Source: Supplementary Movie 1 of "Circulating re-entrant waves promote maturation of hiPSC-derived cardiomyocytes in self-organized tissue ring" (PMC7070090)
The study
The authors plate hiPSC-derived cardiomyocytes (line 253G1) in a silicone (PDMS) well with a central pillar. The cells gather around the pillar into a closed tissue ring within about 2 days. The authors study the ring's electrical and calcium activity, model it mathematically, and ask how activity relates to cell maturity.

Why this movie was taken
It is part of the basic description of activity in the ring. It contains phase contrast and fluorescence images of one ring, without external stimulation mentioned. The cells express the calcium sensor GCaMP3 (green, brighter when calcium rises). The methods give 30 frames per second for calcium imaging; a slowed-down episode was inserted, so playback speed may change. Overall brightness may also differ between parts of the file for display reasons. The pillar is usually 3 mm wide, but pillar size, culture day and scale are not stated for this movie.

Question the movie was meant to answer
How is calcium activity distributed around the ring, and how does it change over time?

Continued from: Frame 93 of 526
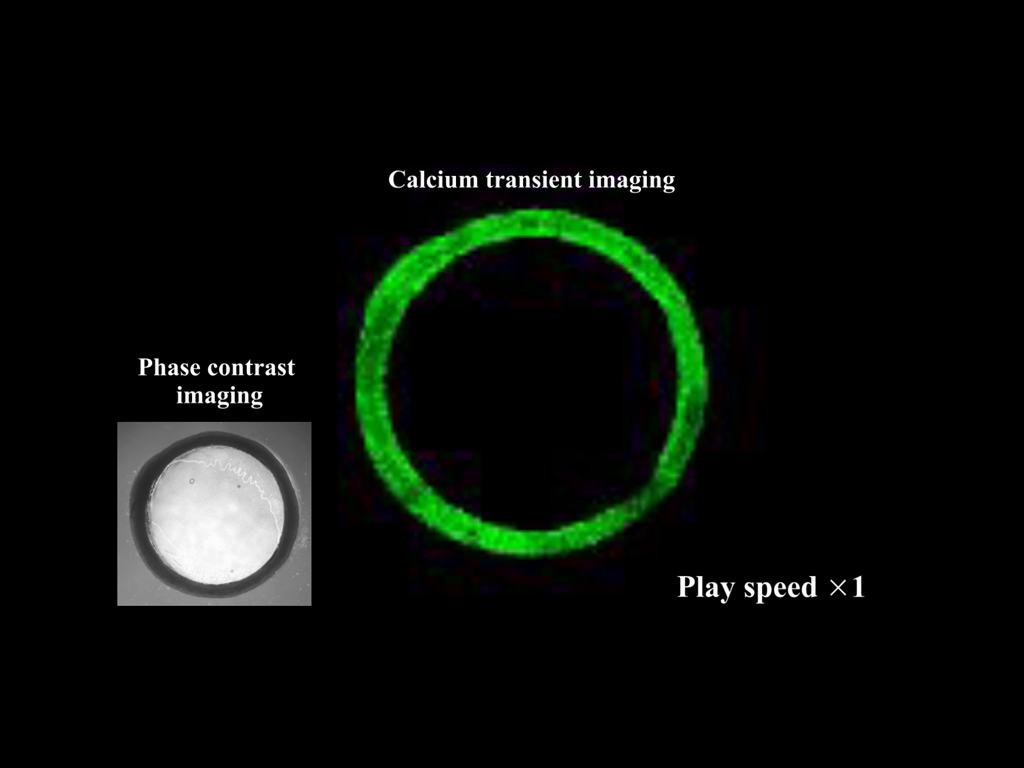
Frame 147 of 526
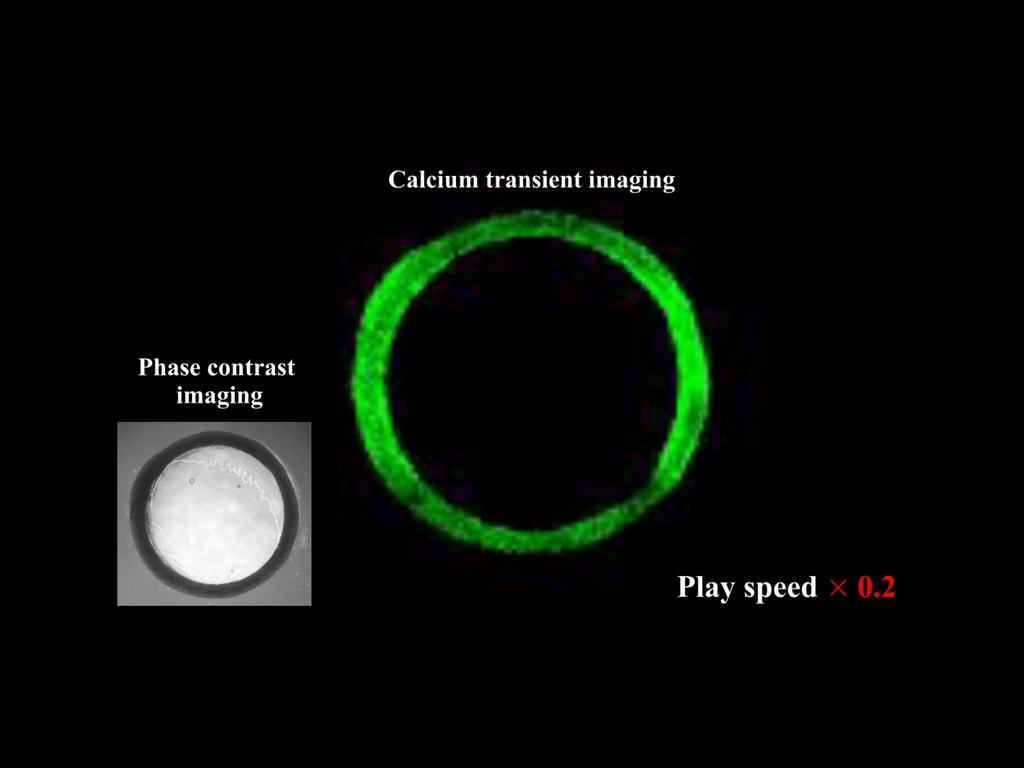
The ring still holds two calcium waves, on opposite sides and both turning anticlockwise. At normal speed each wave makes about 2.6 more circuits without dying out, merging or reversing, until the slowed episode starts. There one wave spreads from the upper left down the left flank toward the lower left, while the other climbs from the lower right up the right flank into the upper right. GCaMP3 falls behind them, at the top and in the narrow lower-right tissue, as calcium is cleared before the next activation.

The apparent slowing comes from fivefold slower playback, with each recorded image held for about four movie frames. Allowing for that, the waves cover nearly the arc expected from their earlier speed, giving no sign of conduction slowing. At the change of speed the crests fail to advance and slip back slightly, so the slowed footage is probably cut in from another moment. I therefore cannot match either wave to its earlier identity or add the two stretches into one duration.

The uninterrupted rotation before the cut favours stable paired re-entry. Probably each wave keeps finding tissue recovered from the other, so the re-entry needs no pacemaker, though calcium alone cannot show excitability.

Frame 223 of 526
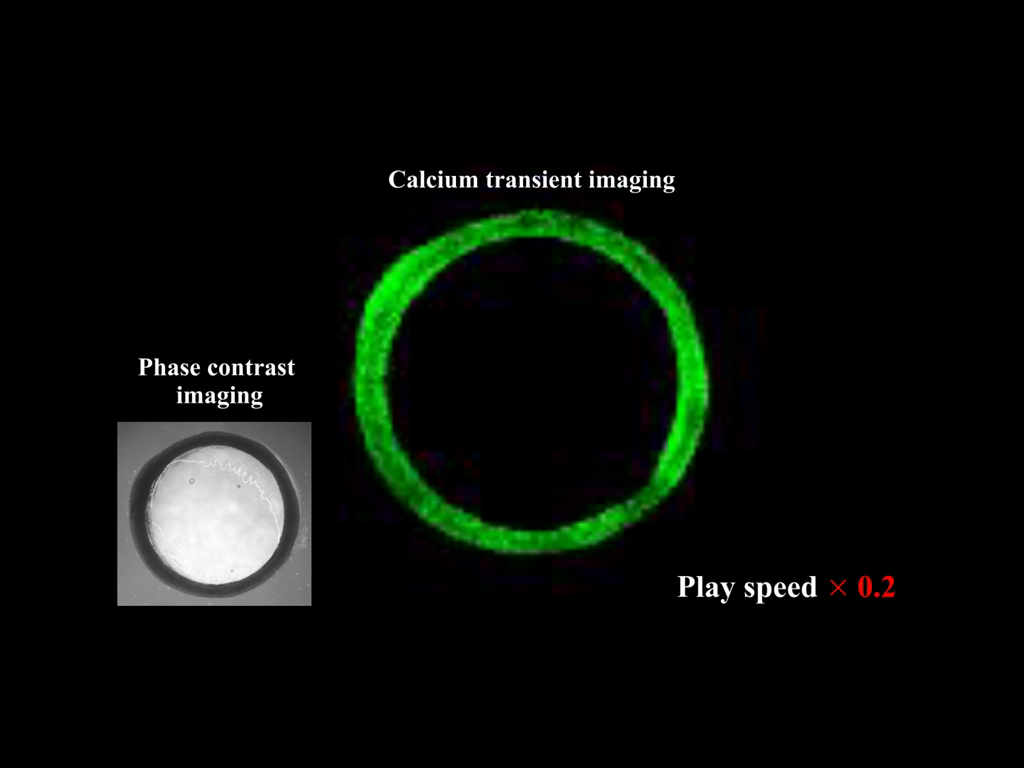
The ring still sustains two calcium waves, on opposite sides and both turning anticlockwise. GCaMP3 brightening spreads from the top and upper left into the left flank, while the other wave moves from the bottom through the narrow lower-right tissue into the right flank. Calcium falls behind them at the top and lower left, so excitation and clearance keep alternating, and the narrow segment still conducts.

At one-fifth speed this interval spans a little under two local activations, about 330 degrees or nearly one circuit per wave. The crests now sit about 30 degrees behind their frame-147 positions, as the earlier rhythm predicts. That regularity suggests conduction time and recovery are balanced around the loop, favouring stable paired re-entry. The shallower contrast probably reflects this different phase, not weaker calcium release.

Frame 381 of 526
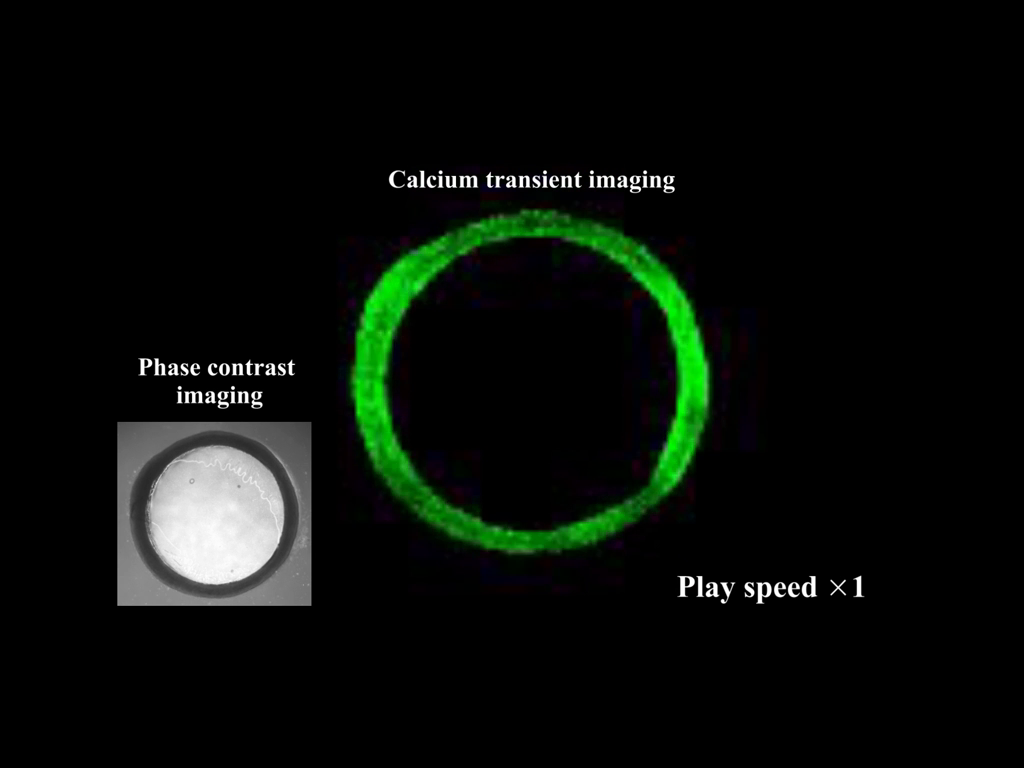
The ring shows the same paired rotation at normal speed as in the slowed episode: two calcium waves, half a circumference apart, still run anticlockwise. Each region is re-excited about every 8.3 movie frames, so each wave needs nearly 17 per circuit. The GCaMP3 minima also move anticlockwise, from the top through the upper left to the lower left and from the lower right up the right flank, as release and clearance alternate.

Successive waves leave nearly the same pattern, with no obvious beat-to-beat alternation in calcium release. The relative trough is deepest in the narrow lower-right tissue, intermediate at the top, upper left and bottom, and shallowest on both flanks. The lower-right signal swings by about as much as elsewhere but from a much lower floor, so thin tissue probably explains most of its darkness. It does not block conduction.

Much of this interval is repeated footage. As the slowed episode ends, the waves jump out of step; the recording then restarts from that episode's first image and runs on through the opening footage. Only about one and a half circuits after roughly frame 355 are new. The repeats therefore add no time, but the single unbroken run they reveal keeps one interval, which suggests that circuit length, conduction speed and recovery still set the rate.

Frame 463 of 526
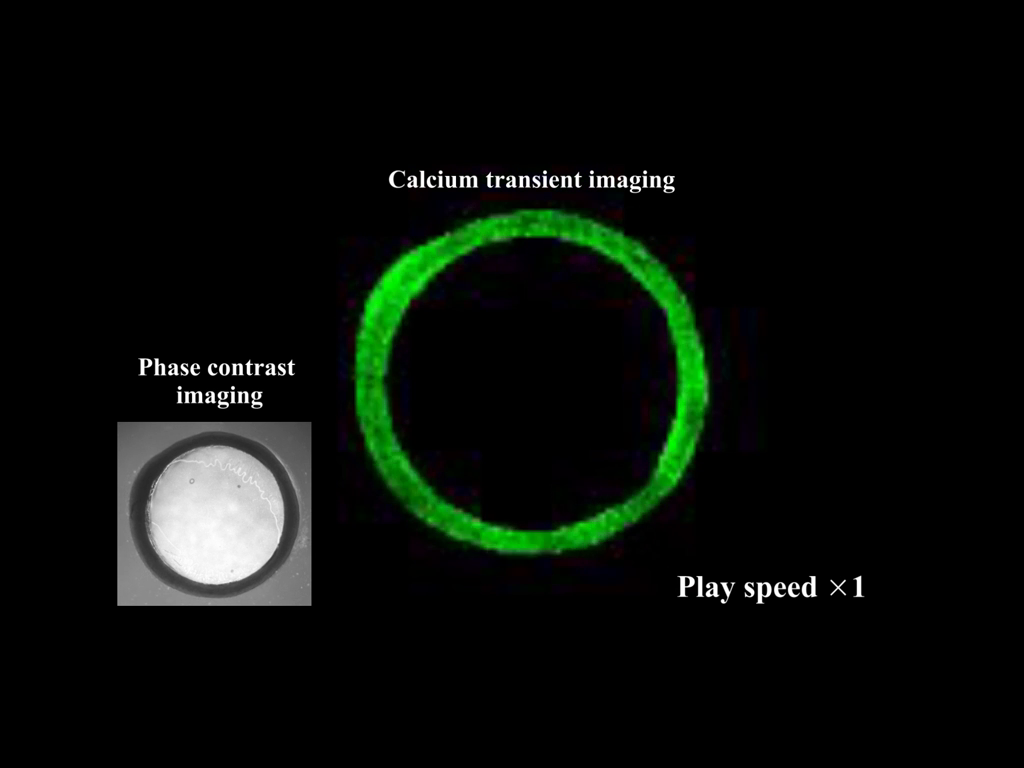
The ring holds the same paired re-entry, with no sign of fatigue, drift in direction or loss of a wave: two calcium waves still run anticlockwise on opposite sides after roughly nine or ten more local activations, or nearly five circuits each. The top and the narrow lower-right tissue still empty and refill without block, and GCaMP3 reaches similar peaks and troughs, so neither calcium release nor clearance has visibly weakened.

The upper-left cells brighten within about two movie frames but take four or five to dim. That matches the steep front and gradual wake seen at frame 93, and probably reflects quick sarcoplasmic release and slower removal, with sensor lag lengthening the fall.

At the end of one eight-frame span the crests sit slightly behind where they began, so the local cycle is a little longer than the eight frames I gave. This need not mean slowing, since the sampling is coarse. The absolute rate remains unverified.

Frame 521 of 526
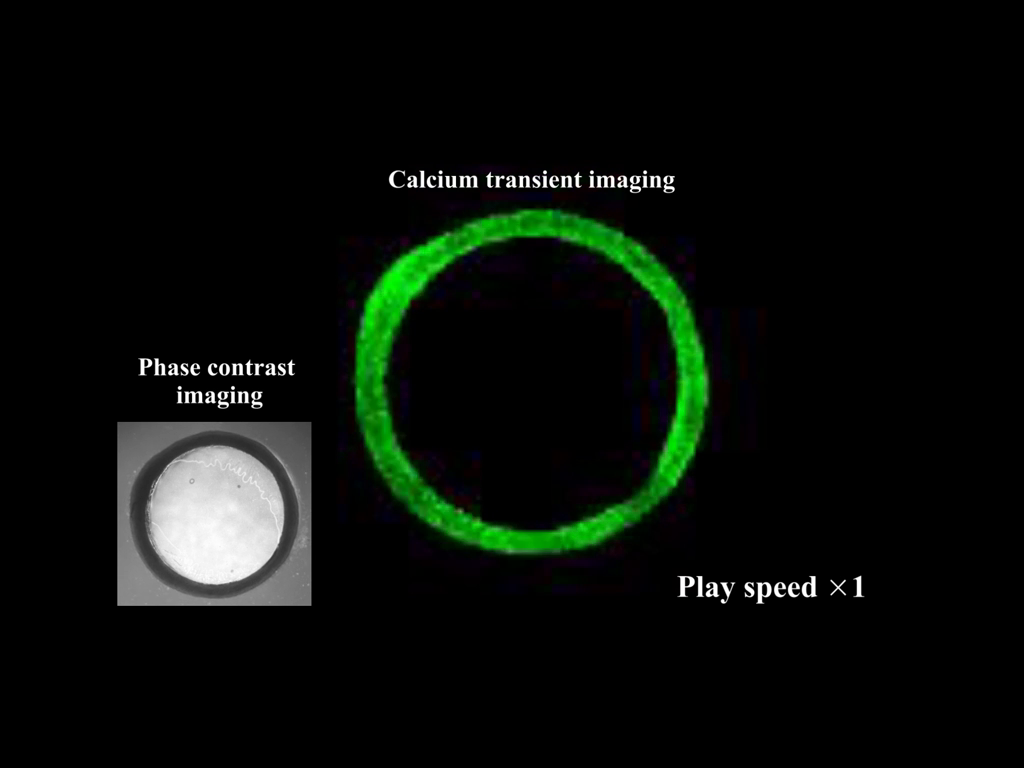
The paired re-entry persists almost to the end of the movie: two calcium waves still run anticlockwise half a circumference apart, so opposite cell groups rise together. GCaMP3 brightens first at the upper right and lower left, then at the top and bottom, and finally at the upper left and narrow lower right, while the flanks dim as calcium is cleared.

The pattern nearly matches frame 463 after seven local activations in 58 frames. This puts the local cycle at about 8.3 frames and explains the slight lag I noted, without any slowing. In the slowed episode each recorded image lasted about 4.2 movie frames, which at one-fifth speed and 30 images per second means about 25 movie frames per second. Local activation is then close to 3 Hz, or 2.7 Hz if the regular larger step in each cycle marks a missing image. Each wave rotates at half that rate.

Each cell group thus answers two waves per circuit, a heavy, steady workload. In related closed-loop hiPSC-cardiomyocyte tissue, travelling waves beat at about 3–4 Hz and promoted maturation [PMC10850789]; re-entry might do so here, but this movie does not test it. Neither the waves' origin nor their end is seen, and calcium alone cannot reveal the membrane's recovery margin.

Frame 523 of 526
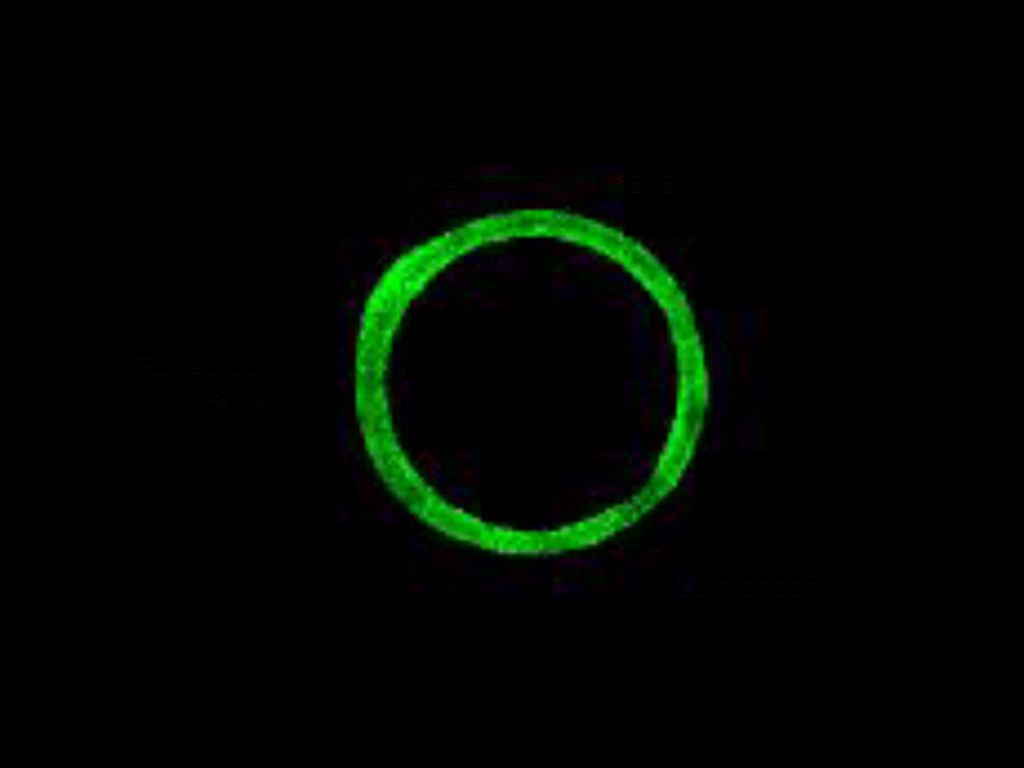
The ring still carries its two calcium waves half a circumference apart, and for one more step they advance anticlockwise as before. GCaMP3 rises from the upper left into the left flank and from the lower right up the right flank, while the top and bottom dim as calcium is cleared behind each wave.

The pattern then changes abruptly: the flanks fall and the top and bottom brighten again within a single frame, as if the waves had stepped back about 20 degrees or skipped most of a local cycle. The labels vanish at that same moment, so an edit probably joins footage from another phase. Reversal or reset is a weaker reading, because the paired, opposite arrangement is intact and no collision or new starting site appears. The cut does not weaken the long unbroken run before it, which still supports sustained paired re-entry.

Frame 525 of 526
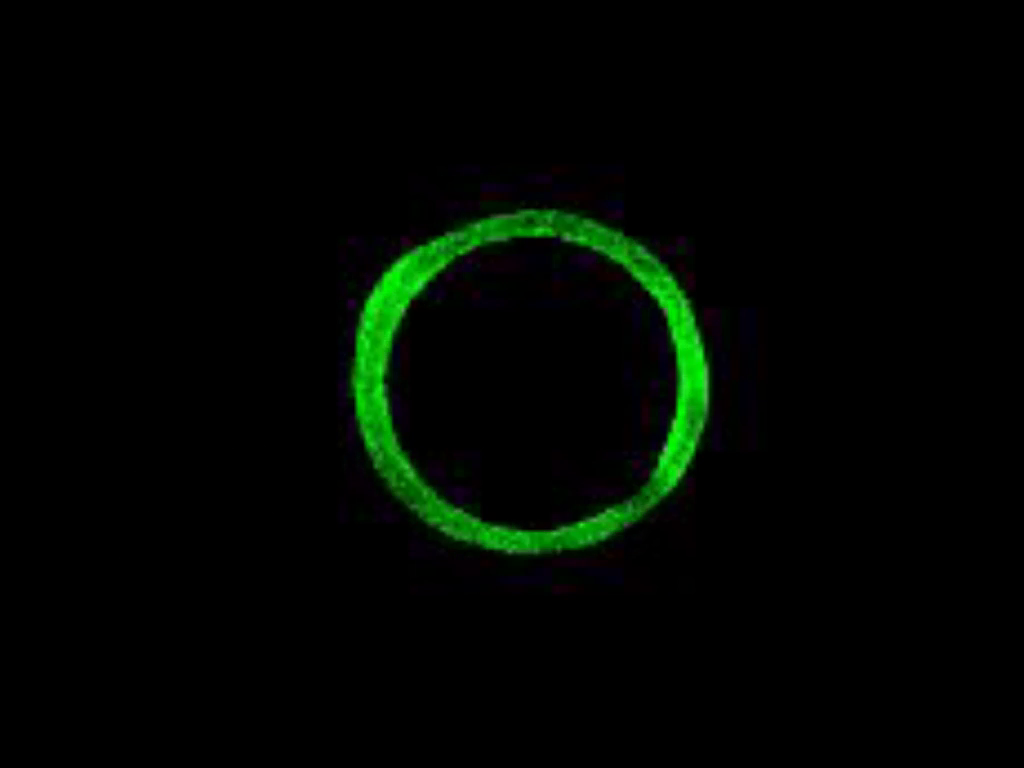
The two calcium waves resume their anticlockwise advance after the apparent cut, still on opposite sides of the ring. One recruits the left flank from the upper left; the other fills the dim patch in the right flank and runs toward the upper right. Meanwhile GCaMP3 falls at the top, lower left and bottom as calcium is cleared behind each wave. Those dimming cells also lie ahead of the opposite wave, so they are probably recovering for its arrival.

Over two movie frames each wave covers about 29 degrees, roughly a twelfth of the ring, close to two ordinary steps of the earlier rhythm. This unchanged direction and pace make the abrupt shift at frame 523 an even weaker case for reversal, and an edit remains the likelier cause.

The movie closes with the ring still in apparent paired re-entry: calcium is high in two travelling arcs and low between them. It shows neither how the waves began nor whether they would stop spontaneously.

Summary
The hiPSC-cardiomyocytes form a closed, conducting loop. Gap-junction current probably excites each next group of cells, which release calcium and then clear it, probably through SERCA and sodium-calcium exchange. GCaMP3 shows two calcium waves half a circumference apart, both turning anticlockwise. Their motion becomes clear from frame 65 during a brightness fade-in, and by frame 77 the upper-left cells have fallen and risen again. Between frames 79 and 87 each wave turns almost half a circuit and takes the other's place. The fivefold slowed episode and the opening footage are both repeated within one longer run at normal speed, frames 255 to 522. That run holds about 16 circuits and 32 local activations, with no visible block, merging, reversal or loss of amplitude. Local activation takes about 8.3 normal-speed frames, and each circuit about twice that. If images were taken at 30 per second and shown in real time, these are about 0.33 and 0.67 seconds, or 3 and 1.5 Hz; regularly missing images could lower this to about 2.7 and 1.4 Hz. A jump at frame 523 is probably an edit; by frame 525 the waves advance as before. Two-wave re-entry explains this best, but the origin and end are unseen.

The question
Calcium is unevenly distributed: two high-calcium arcs on opposite sides alternate with two low-calcium gaps, and the whole pattern rotates anticlockwise. Each region therefore rises and falls twice per circuit, while opposite regions rise together. The movie answers this clearly for pattern and direction, best in frames 87 to 93, and the unbroken run to frame 522 shows persistence for about eleven seconds at real-time speed. In a companion movie, a ring labelled as having no re-entrant wave flashes almost all round at once, with long quiet gaps, quite unlike this ring. The answer is partial for mechanism and rate: no fixed starting site or colliding fronts appear, which favours re-entry over a simple pacemaker, but voltage was not imaged. The phase contrast inset stays unchanged, so it says nothing about contraction.

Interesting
1. Two nearly evenly spaced waves share one loop. Each cycle of excitation and recovery must fit within half the circumference, and slower conduction in incompletely recovered tissue might maintain the spacing. A model of such rings derives wave number, speed and spacing from this kind of recovery dependence [PMC7031392]. I am confident of the arrangement, not of that mechanism. Voltage mapping while a timed stimulus shifts or removes one wave would test whether spacing recovers and whether local rate halves.

2. The lower-right tissue is the thinnest part of the ring, roughly two thirds of the usual width, yet conducts without visible block. It has the deepest relative trough because its floor is low; the size of its swing is ordinary. Thin tissue is the likely reason, but locally faster clearance is not excluded. Both flanks have shallow troughs although only the left is thick, so thickness alone does not explain the whole pattern. Ratiometric calcium imaging with thickness mapping, plus local conduction velocity, would separate these.

3. Calcium signal rises faster than it falls, and wakes still fluoresce, without obvious alternation between beats. Cells may tolerate this rate with elevated diastolic calcium, but in beating neonatal heart cells GCaMP3 fluorescence took about 220 ms to decay [PMC4630588], a large part of the cycle here, so sensor lag could mimic that and confidence is low. A faster calibrated dye, before and after stopping the waves, and SERCA inhibition would test it.

